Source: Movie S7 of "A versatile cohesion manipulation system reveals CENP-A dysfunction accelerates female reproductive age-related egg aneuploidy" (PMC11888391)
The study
The authors engineered mice in which REC8, a meiosis-specific cohesin subunit, carries an FKBP12(F36V)-mClover3 tag, so that it can be imaged and targeted for rapid degradation in oocytes and eggs. They use this to study chromosome cohesion and egg aneuploidy.

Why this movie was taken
It is the control for a nanobody-based TRIM-Away experiment. A metaphase II-arrested egg from a REC8-FKBP12(F36V)-mClover3 mouse, expressing TRIM21, was injected with mRNA encoding a nanobody against Gephyrin (control); the matching experimental eggs received a GFP nanobody that recognises the REC8 tag. Single panel; grey is H2B-mScarlet, marking chromatids. No other structure is labelled. Confocal time-lapse, one frame every 6 min, printed clock 0 to 210 min; 0 is the start of imaging. Z-stacks covered about 40 µm in 1.5 µm steps; how they were displayed here is not stated. Scale bar 10 µm.

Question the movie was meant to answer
How are the chromatids arranged in this control egg, and does their arrangement or spread change over the recording?

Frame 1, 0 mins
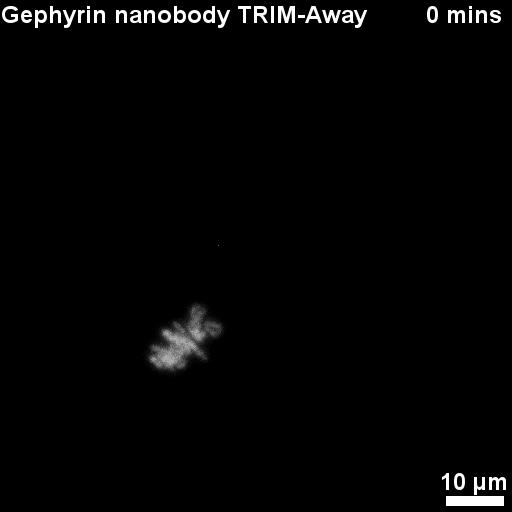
This is a mouse egg halted at metaphase II, normally with 20 chromosomes, each a pair of sister chromatids. In mouse eggs, the sisters are held together mainly by REC8 cohesin around their centromeres, because arm cohesin is cleaved in anaphase I. Spindle microtubules pull sister kinetochores toward opposite poles, and cohesin resists, which keeps the pairs under tension at the equator. EMI2 restrains the APC/C, keeping separase inactive until fertilisation.

TRIM-Away tests whether REC8 is what holds this arrangement: TRIM21 sends nanobody-bound protein to the proteasome. Here the nanobody targets Gephyrin, so REC8 should be spared, and the movie controls for TRIM21, injection and imaging.

At the start, the chromatids form one compact group about 13 µm long, consistent with a metaphase plate seen roughly side-on. Arms project from both sides, and one rod spans the plate, probably a sister pair whose telocentric chromatids point toward opposite poles. Chromosomes at one end sit more loosely than the dense mass at the other, but no separate chromatid sets are moving apart toward poles. The spindle and REC8 are not visible, so tension and cohesion are inferred, and overlap prevents counting individual pairs.

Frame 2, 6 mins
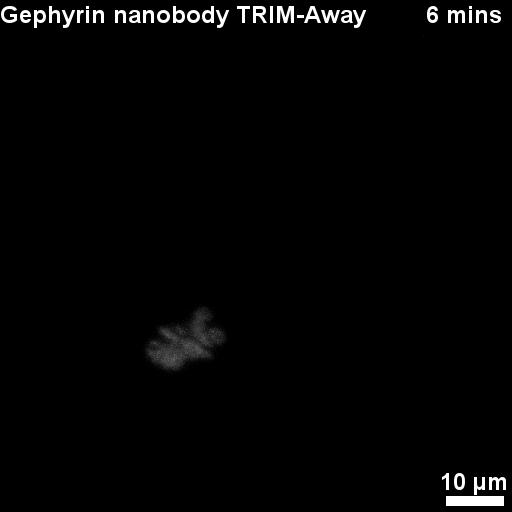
The egg stays in metaphase arrest: the chromatids remain one cohesive group with the same neighbours, including the plate-spanning rod and the looser chromosomes at one end. The group is still about 13-14 µm long, and no chromatid has broken away or travelled toward a pole. This is what intact pericentromeric cohesion should look like under steady spindle pull, though six minutes is too short to tell whether it will last.

The chromosomes shift by roughly a micron or less, and the outline becomes slightly fuller between the projecting arms. That probably reflects a small tilt of the spindle in depth together with ordinary jostling of chromosomes on dynamic microtubules; the movie cannot separate the two. H2B dims sharply across all chromosomes at once, which points to bleaching, focus or display rather than histone loss or decondensation, since the rods keep their form.

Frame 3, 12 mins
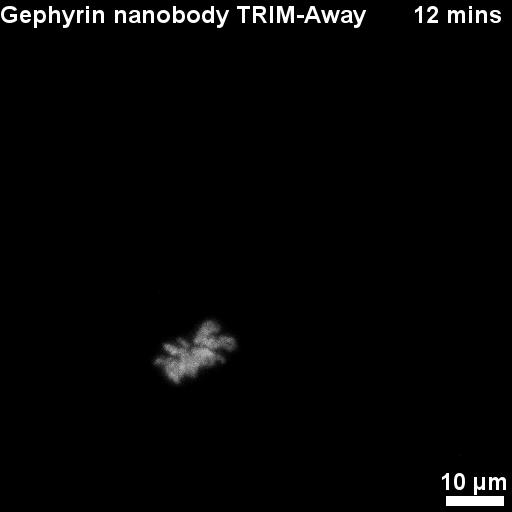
The chromosomes stay together as one plate-like group, so the egg still appears to be in metaphase arrest, with no sign that sister chromatids have lost cohesion. The whole group has moved about 2-3 µm and kept its overall tilt and its looser end. Such shared movement fits a spindle carrying its chromosomes, or the egg or stage drifting. Without a visible cortex, these cannot be told apart.

Arms now project more distinctly from both sides, and the plate-spanning rod is no longer traceable as one continuous piece. Its ends lie near short arms on opposite faces, but this does not show that a sister pair has split: a small spindle roll or a different depth could produce the same view. The group is about 14-15 µm long, only marginally more than before, and no chromatid lies away from it.

H2B has brightened again across all chromosomes, so bleaching cannot explain most of the earlier dimming; focus or display is more likely.

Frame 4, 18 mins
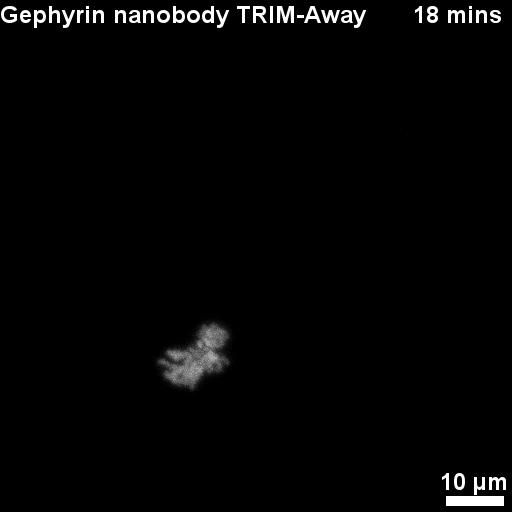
The egg still shows no anaphase-like separation, but its chromosomes have rearranged at the looser end of the plate. The two projections there at 12 min have given way to one rounded lobe about 5 µm across, joined to the rest by a narrower neck, plus a shorter projection beside it. The lobe is too wide to be a single chromatid, so it is probably several overlapping chromosomes.

The group also appears more steeply tilted, and the arms on one face now lie almost parallel. A rolling or tilting spindle could produce both changes by bringing chromosomes at different depths into line. Local shifting of chromosomes on dynamic microtubules could contribute, and H2B alone cannot separate the two.

Loss of cohesion would be expected to free single chromatids to move poleward or scatter. Here the lobe stays attached, and the group's longest span remains about 13-14 µm. The arrangement has therefore changed without clear spreading, although individual sister pairs still cannot be resolved.

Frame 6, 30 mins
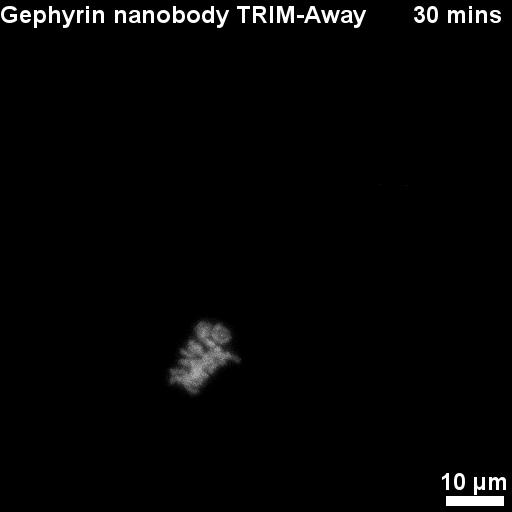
The egg remains in metaphase-like arrest while its chromosomes keep shifting within one connected plate. The rounded lobe at the looser end now resolves into two bodies, each about 3 µm across and still touching. This supports the earlier reading of overlapping chromosomes. They lie roughly across the plate, so they could be the two sides of one chromosome or separate neighbours, perhaps with arms folded or seen partly end-on. The dark line between them is therefore not evidence that sister cohesion has failed.

The plate stands more steeply, with several arms in a comb-like row along one face and a single thin arm, probably one chromatid, reaching from the opposite face. Spindle rotation probably accounts for much of this new view, with microtubule-driven jostling adding local changes. The longest span stays near 14 µm and no chromatid lies apart, so 30 minutes of spindle pull has produced rearrangement without scattering, as expected if REC8 is spared.

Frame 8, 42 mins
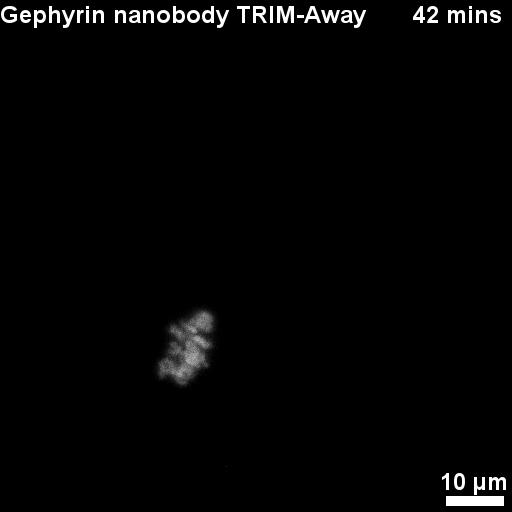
The egg still holds its chromosomes in one metaphase-like plate, while the whole group travels about 3 µm and turns more upright, as a moving and rotating spindle would carry it. Drift of the egg could add to the travel. The two touching bodies at the looser end first merge into one oblong mass, then appear as a single lobe about 3-4 µm across, so the dark line between them at 30 min was not the start of a lasting split.

Short arms now project from both faces, and the thin arm has given way to a stouter rod, possibly the same arm seen at another angle. A dark pocket has opened inside the plate near its denser end. Probably the tilt exposes a space between chromosomes at different depths, although local shifting could also open it. The plate remains about 14 µm long and, apart from projecting arms, roughly 7 µm thick. Two separating chromatid sets would thicken it, so there is still no sign of cohesion loss.

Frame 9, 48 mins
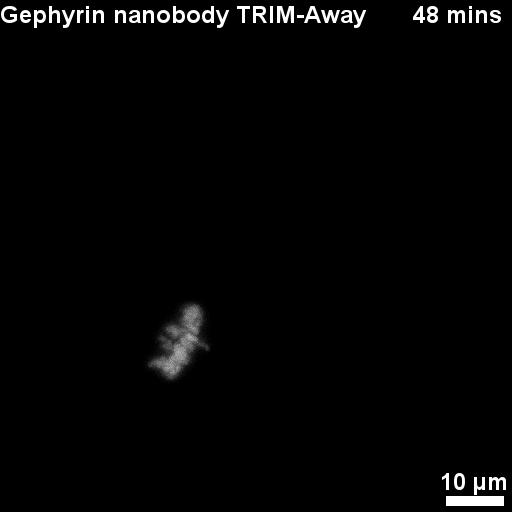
The egg's chromosomes now line up as a narrower, more continuous band, still in metaphase-like arrest. The dense core is about 4 µm across and the plate still about 13-14 µm long. The plate has probably rolled closer to edge-on, so chromosomes that were spread in depth now overlap along the equator. The whole group also shifts about 2 µm, again by spindle movement or egg drift.

The stouter rod on one face has become a thin arm about 2-3 µm long, which supports its being the same arm seen at another angle, though a neighbouring chromatid could have replaced it. On the opposite face, the internal pocket now opens outward between dim, stubby arms and a tapering arm at the denser end, as expected if it was only a space between chromosomes.

The dim arms look faintly separated from the core in places, but they stay close beside it. Their dimness could reflect less overlap or a different depth, so they are not evidence of freed chromatids.

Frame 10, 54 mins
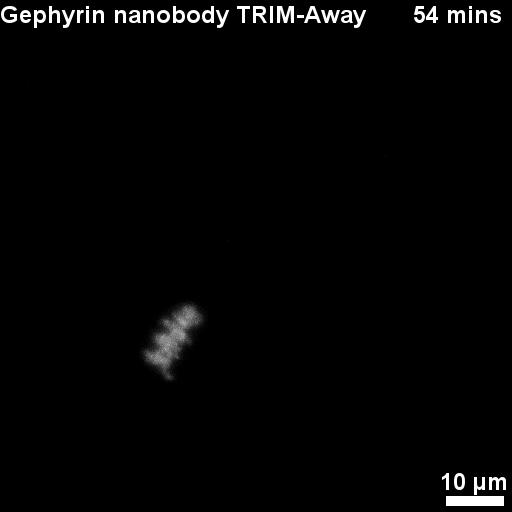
The egg's chromosomes remain gathered at the equator in a metaphase-like plate, and the dim arms that looked faintly detached at 48 min are no longer distinct. Stubby arms now run continuously into the band on that face and the pocket beside them has largely closed, which supports the earlier caution that they were not freed chromatids. A further roll of the spindle probably brought arms at different depths into overlap, although chromosomes shifting closer together would look similar.

The thin arm midway along the opposite face has given way to short, blunt ones. At the denser end, the compact mass now tapers into a slender arm about 3 µm long, angled outward but still attached. It is probably one chromatid arm exposed by the changed view, and H2B cannot show whether its sister is beside it.

The plate is still about 14 µm long, with no second chromatid set and no outlying chromatid, so 54 minutes of arrest have brought no clear spreading.

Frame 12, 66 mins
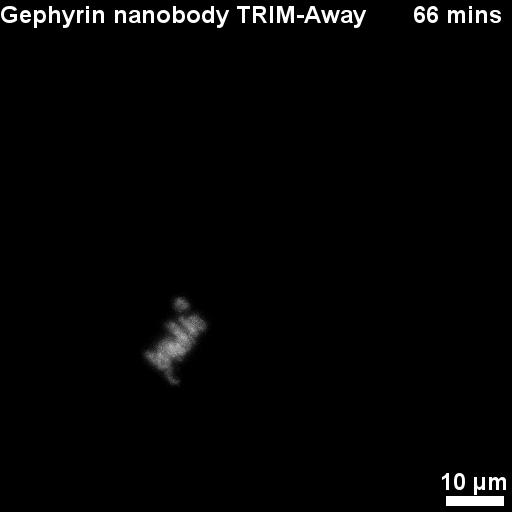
One chromosome body has come away from the egg's plate, the first apparent outlier in this control. It was part of the rounded mass at the looser end, bulged from one face by 60 min, and is now a ball about 2.5-3 µm across with a dark gap of under 1 µm. Its displacement is mainly along the presumed spindle axis. It could be an intact sister pair pushed or pulled off the equator by unbalanced microtubule forces, or a single chromatid whose cohesion failed. No matching partner has left the opposite face, and a link at another depth could be missed, so H2B alone cannot decide.

The rest of the egg's chromosomes stay in metaphase-like alignment. Parallel rods now lie across the plate, as expected for sister pairs under bipolar tension. At the denser end, the slender arm is slightly longer, about 3-4 µm, and still attached. One outlier is neither anaphase nor general scattering; whether it returns matters.

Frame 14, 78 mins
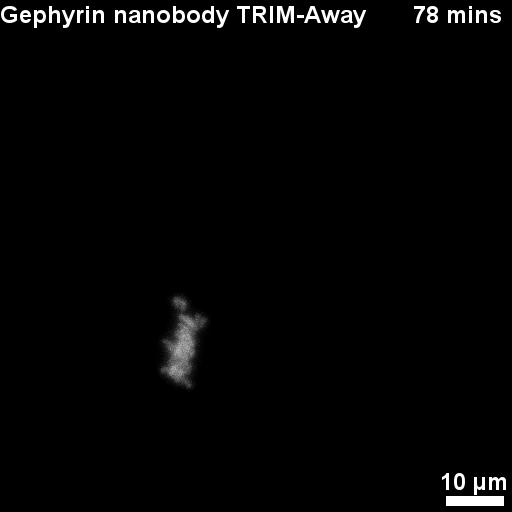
The egg's outlying chromosome has not moved on toward a pole; it comes back toward the equator and sits just beyond the looser end of the plate. The ball hardly moves while the plate steepens by about 25° beneath it. At 72 min it still stands about 3 µm off the plate's midline, and by 78 min about 1.5 µm, with the dark gap narrowed to a faint neck of H2B signal. Turning within the image plane would not change that offset, so either microtubules are returning the chromosome toward alignment or the spindle has also rolled in depth. Realignment would not identify it: in REC8-depleted mouse eggs, most misaligned single chromatids are also carried back to the equator [PMC9858517]. It could be an intact sister pair or one chromatid.

The other chromosomes stay in metaphase-like arrest. Their parallel rods merge into a dense band about 4 µm thick, probably as the spindle rolls, and near the looser end a short lobe now projects from the face opposite the ball's earlier position. The slender arm at the denser end shortens to a stub. Including the ball, the group spans about 15-16 µm, slightly more than before, with no second detached body and no general scattering.

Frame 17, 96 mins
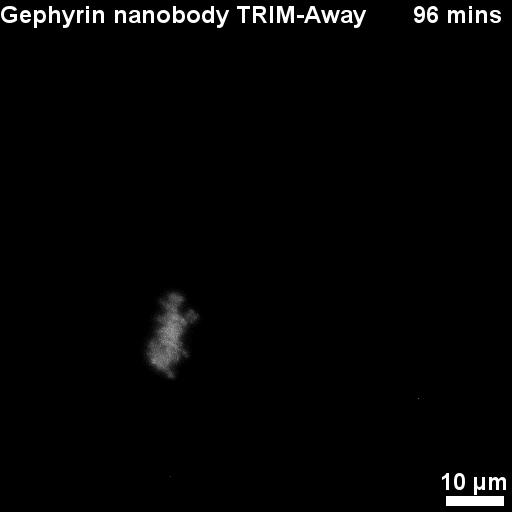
The egg's outlying chromosome has rejoined the plate, so the spindle can still balance it at the equator. A dark gap separates the ball at 84 min, when the group including it spans about 16 µm. By 90 min the ball touches the plate on its midline, and by 96 min it belongs to a continuous cap about 4 µm wide. This does not show that its sisters are joined: in eggs with partly degraded REC8, about 62% of misaligned single chromatids also returned to the equator within three hours [PMC9858517]. A softer image and overlap in depth could also hide a remaining gap.

Parallel rods cross the plate briefly at 84 min and then blur into a mass that broadens to about 6 µm at the denser end, probably as the spindle rolls. Beside the cap, a knob about 2 µm across stands off one face on a dim, narrow neck. It lies where a plate-spanning rod ended at 84 min, so it is probably a chromosome end rather than a freed chromatid.

The group has shifted about 2-3 µm and again spans about 14-15 µm, so the egg remains in metaphase-like arrest without scattering.

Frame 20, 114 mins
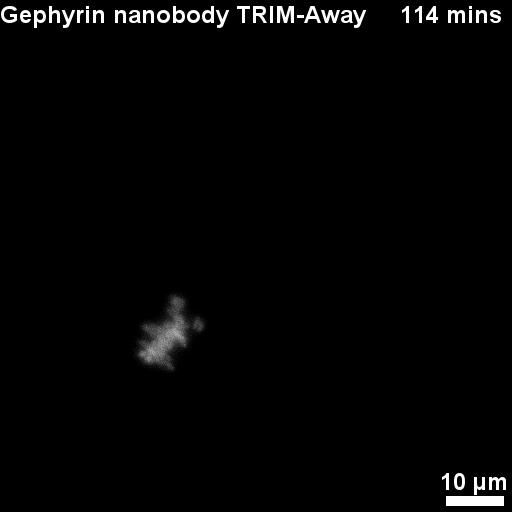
The egg's plate has an outlying body again at the looser end, probably a different one from the earlier ball. It is about 2 µm across and separated from its neighbours by a dark gap of roughly 1 µm. The ball appears to stay at the tip of the plate, as a rounded lobe at 102 min and again at 114 min, while the new outlier lies on the face where the knob stood at 96 min. The knob looked like a short projection at 102 min and blended with the cap at 108 min, so the match is likely but not certain.

The gap weakens my reading of the knob as merely a chromosome end. An unstably aligned sister pair seen end-on, a single chromatid, or a dim link at another depth would all fit. The body stays only about 3 µm off the equator. The tip lobe leans to the other side of the plate's midline, so the two could be the ends of one stretched pair, separated sisters, or unrelated neighbours; H2B cannot say which.

The other chromosomes tilt and narrow to a core about 4 µm wide, exposing arms on both faces, probably as the spindle turns. The connected plate spans about 13 µm, so metaphase-like arrest persists with one local outlier rather than general scattering.

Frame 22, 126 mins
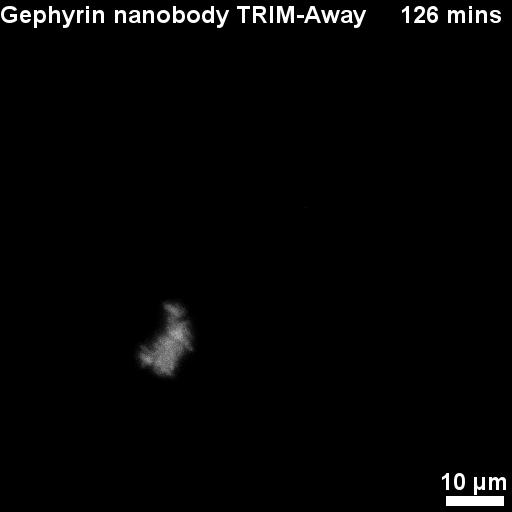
The egg's outlying body has again failed to escape: it is gone as a separate piece by 120 min, and no gap isolates any chromatid at 126 min. At 120 min short parallel rods crossed the plate, and one rod end lay on the face where the body had been, so it may have been the end of a plate-spanning chromosome or an unstable sister pair that was pulled back. A single chromatid returning to the equator would look the same, as such returns are common in REC8-depleted mouse eggs [PMC9858517], and overlap in depth could also hide one.

By 126 min the rods merge into a core about 5-6 µm wide. At the looser end, one rod about 3-4 µm long lies across the plate on a dim neck, as a bi-oriented chromosome might. At the denser end, a lobe protrudes from one face but stays attached. Spindle rotation plus local jostling probably explains both. The group spans about 12-13 µm, so this control remains metaphase-like, without progressive scattering after two hours.

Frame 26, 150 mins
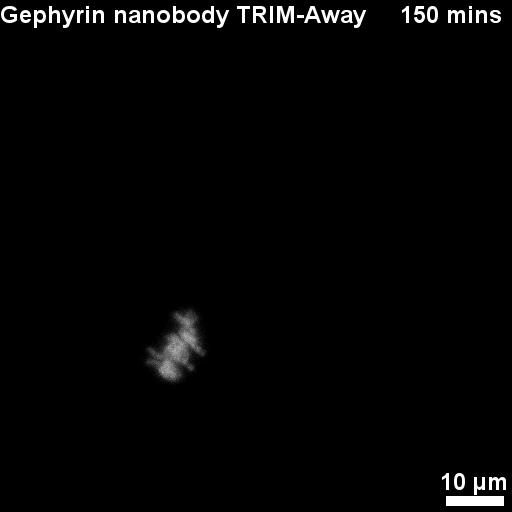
The egg's chromosomes now separate visually into rods lying side by side across the plate, the clearest sign yet of ordered alignment in metaphase arrest. The rods become distinct by 132 min and are sharpest at 144 min. By 150 min they have grouped into blocks, with one rod about 5 µm long crossing part of the plate. The dark grooves run between neighbouring rods, along the presumed spindle axis, whereas anaphase-like separation would open a gap along the equator. Bi-oriented sister pairs under tension would look like this. Rods alone do not prove cohesion, though: after partial REC8 loss most single chromatids also stay near the equator [PMC9858517], and the centromeres are not marked here.

The rod on the dim neck at 126 min is absorbed into a broader cap, and the lobe at the denser end is replaced by two thin arms, with another on the opposite face. Probably the spindle has rolled to a more favourable view, with some local shifting. One slender rod end, midway along that opposite face, persists from 138 to 150 min without moving poleward. The group spans about 12 µm, with no outlier, so there is no sign of cohesion loss.

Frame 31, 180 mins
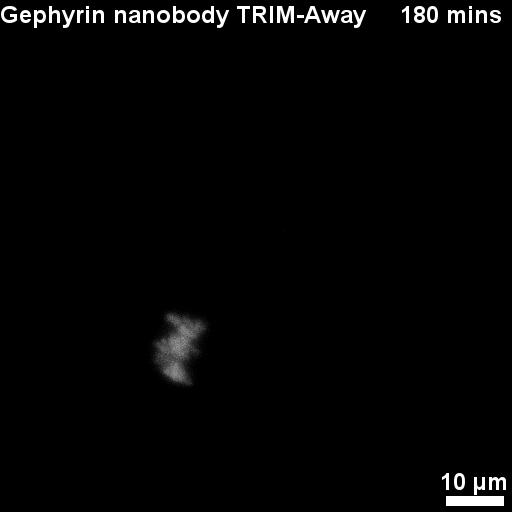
The egg holds its metaphase-like arrest, and its chromosomes stay in one plate through three hours. The plate turns nearly upright by 162 min, and rods still lie side by side across it at 168 min, so ordered alignment recurs, as expected for sister pairs under bipolar tension.

The thin arm on one face near the denser end, a different arm from the slender rod end farther along that face, looks like a detached bead about 1 µm across at 156 min. It stays beside the plate, lies against it at 162 min and is no longer distinct by 168 min. It never moves poleward, so it was probably the tip of a chromosome arm whose link was too dim to see; a bead this small is less than a whole chromatid would usually show.

By 180 min the rods blur together. The looser end forks into a stout arm on one face and a broader lobe on the other, while the denser end tapers to an attached point. Spindle rolling plus local shifting probably explains this; the fork alone does not show sister separation. The group's span varies around 11-14 µm, with no lasting spread, consistent with spared REC8.

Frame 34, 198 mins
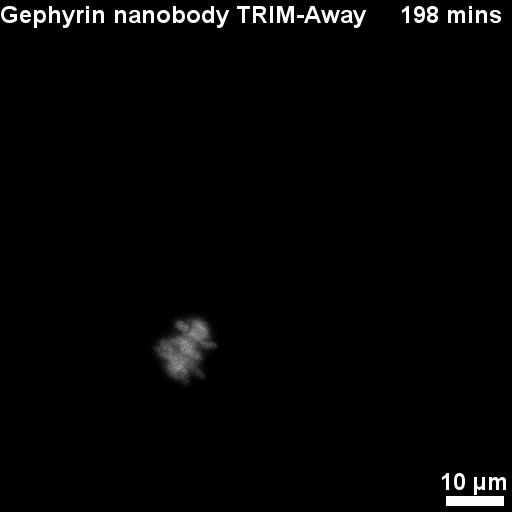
The egg's plate becomes broader without dividing, which fits a spindle tilting in depth while metaphase-like arrest continues. The dense core is only about 4-5 µm thick at 186 min; the plate then leans and broadens to roughly 8 µm at 198 min, excluding thin arms. Its span eases from about 12 to 11 µm. Tilting a disc-shaped plate would thicken its profile without shortening it, so the shorter span needs something more, perhaps a roll of an unevenly filled plate or closer packing of its chromosomes. Separating sisters would also thicken the plate, but H2B fills its centre, and the dark grooves run between rods lying across the plate rather than along the equator.

The fork at the looser end changes: the stout arm shrinks to a knob about 2 µm across, nearly cut off from a rounded lobe. It is probably the same arm seen more end-on, as H2B still links it to the plate. The denser end's taper is gone by 186 min. By 198 min two slender arms project from one face, both still attached. With no chromatid set moving poleward, there is no sign of cohesion loss, though individual pairs remain unresolved.

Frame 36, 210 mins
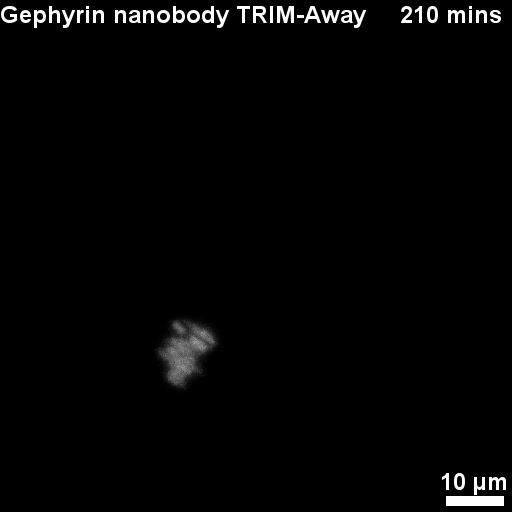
The egg ends the recording at 3.5 hours still in metaphase-like arrest. At 204 min its plate looks the broadest of the recording, about 9 µm against an 11-12 µm span, and the chromosomes resolve into several parallel rods across it. A plate tilted further in depth would show this, and bi-oriented sister pairs would form such rods. By 210 min the plate has narrowed again to about 8 µm and most rods merge, as a small spindle roll would produce, so the broadening is not a lasting split. Two rods remain distinct at the looser end, about 3 and 5 µm long. The slender arms fade or blend into the plate.

The knob is now a short rod about 2.5 µm long, set off at 204 and 210 min by a groove about 1 µm wide. The groove is shallower than the gaps at 66 and 114 min: H2B signal there stays at about half the plate's brightness, so the rod may still be linked or overlapped. It lies roughly in line with one of the longer rods. They could be two ends of one stretched pair with a dim centromeric link, or separate neighbours; a local loss of cohesion cannot be excluded.

The group spans about 11-12 µm, against 13-14 µm at the start, so this control shows shifting and brief apparent outliers but no sustained spread. That fits spared REC8, though cohesion itself is inferred from H2B.

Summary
A metaphase II egg holds sister chromatids together while spindle microtubules pull them toward opposite poles. In mouse eggs, this cohesion is known to depend on REC8 near the centromeres, and blocked APC/C activity keeps separase off. The Gephyrin nanobody should leave REC8 intact.

Over 210 min, the egg kept its chromosomes in one metaphase-like plate. Arms and short rods shifted, and the plate changed its tilt, probably because the spindle rotated while dynamic microtubules moved individual chromosomes. A ball-like body stood about 3 µm off the looser end at 66-72 min, came back toward the equator by 78-84 min and rejoined the plate by 90-96 min. A second small body, probably a different one, stood apart on the other face at 114 min and was no longer separate by 120 min. Parallel rods crossed the plate most clearly around 144 min and again at 204 min, as expected of sister pairs under bipolar tension. The plate broadened at 198-204 min and narrowed again by 210 min, and no two chromatid sets moved apart. Spindle, centromeres and REC8 were unlabelled, so tension and cohesion are inferred.

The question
The chromatids stay gathered in one plate, with arms and rods crossing it. Their local arrangement changes repeatedly, but they show no sustained spread: the group spans 13-14 µm for the first hour, about 16 µm at most while the ball stands off its end (78-90 min), about 12-13 µm at 114-126 min, and 11-12 µm at 210 min. The outliers are brief and stay within a few micrometres of the plate. A short rod at 204-210 min is set off only by a shallow groove that still carries H2B signal.

For comparison, in the study's matching GFP-nanobody egg the chromatids resolve into many short separate bodies, and the group with its outliers reaches about 26 µm by three hours. In a DMSO control egg, bodies also stood off the plate, up to roughly 10 µm, and returned within about 45 min. Brief outliers are therefore not peculiar to this egg.

The movie answers the question clearly for overall arrangement and spread, but only partly for individual pairs, because chromosomes overlap and the depth display is unknown. One egg per condition cannot give the frequency of such events.

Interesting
First, two bodies leave and regain the looser end (66-84 and 114 min). The ball stays traceable at the tip while the second body appears on the other face, so they are probably two chromosomes, or two ends of one, rather than one body leaving twice. Their return does not show intact cohesion: about 62% of misaligned single chromatids also realigned in eggs with partly degraded REC8 [PMC9858517]. I am moderately sure of the excursions but unsure of their identity. Tracking labelled centromeres in 3D at shorter intervals would show whether one kinetochore or two move.

Second, parallel rods repeatedly sharpen and blur (132-168 and 204-210 min). Spindle rolling is likely, though changing tension or focus could contribute. Rods are compatible with paired sisters but do not prove cohesion, because the GFP-nanobody egg also shows parallel rods at times. Labelled microtubules and poles would measure rotation; inter-kinetochore distance would test tension.

Third, the plate shortens gradually, from 13-14 µm early to 11-12 µm by 132-144 min and again from 174 min, with a return to 13-14 µm at 162 min, while the broadening comes only at 198-204 min. Tilt in depth could broaden a disc-shaped plate but would not shorten it, so rolling of an uneven plate or real compaction may add to it; my confidence in compaction is low. Fitting the plate in the original 3D stacks, across several control eggs and with REC8 intensity measured, would separate these.

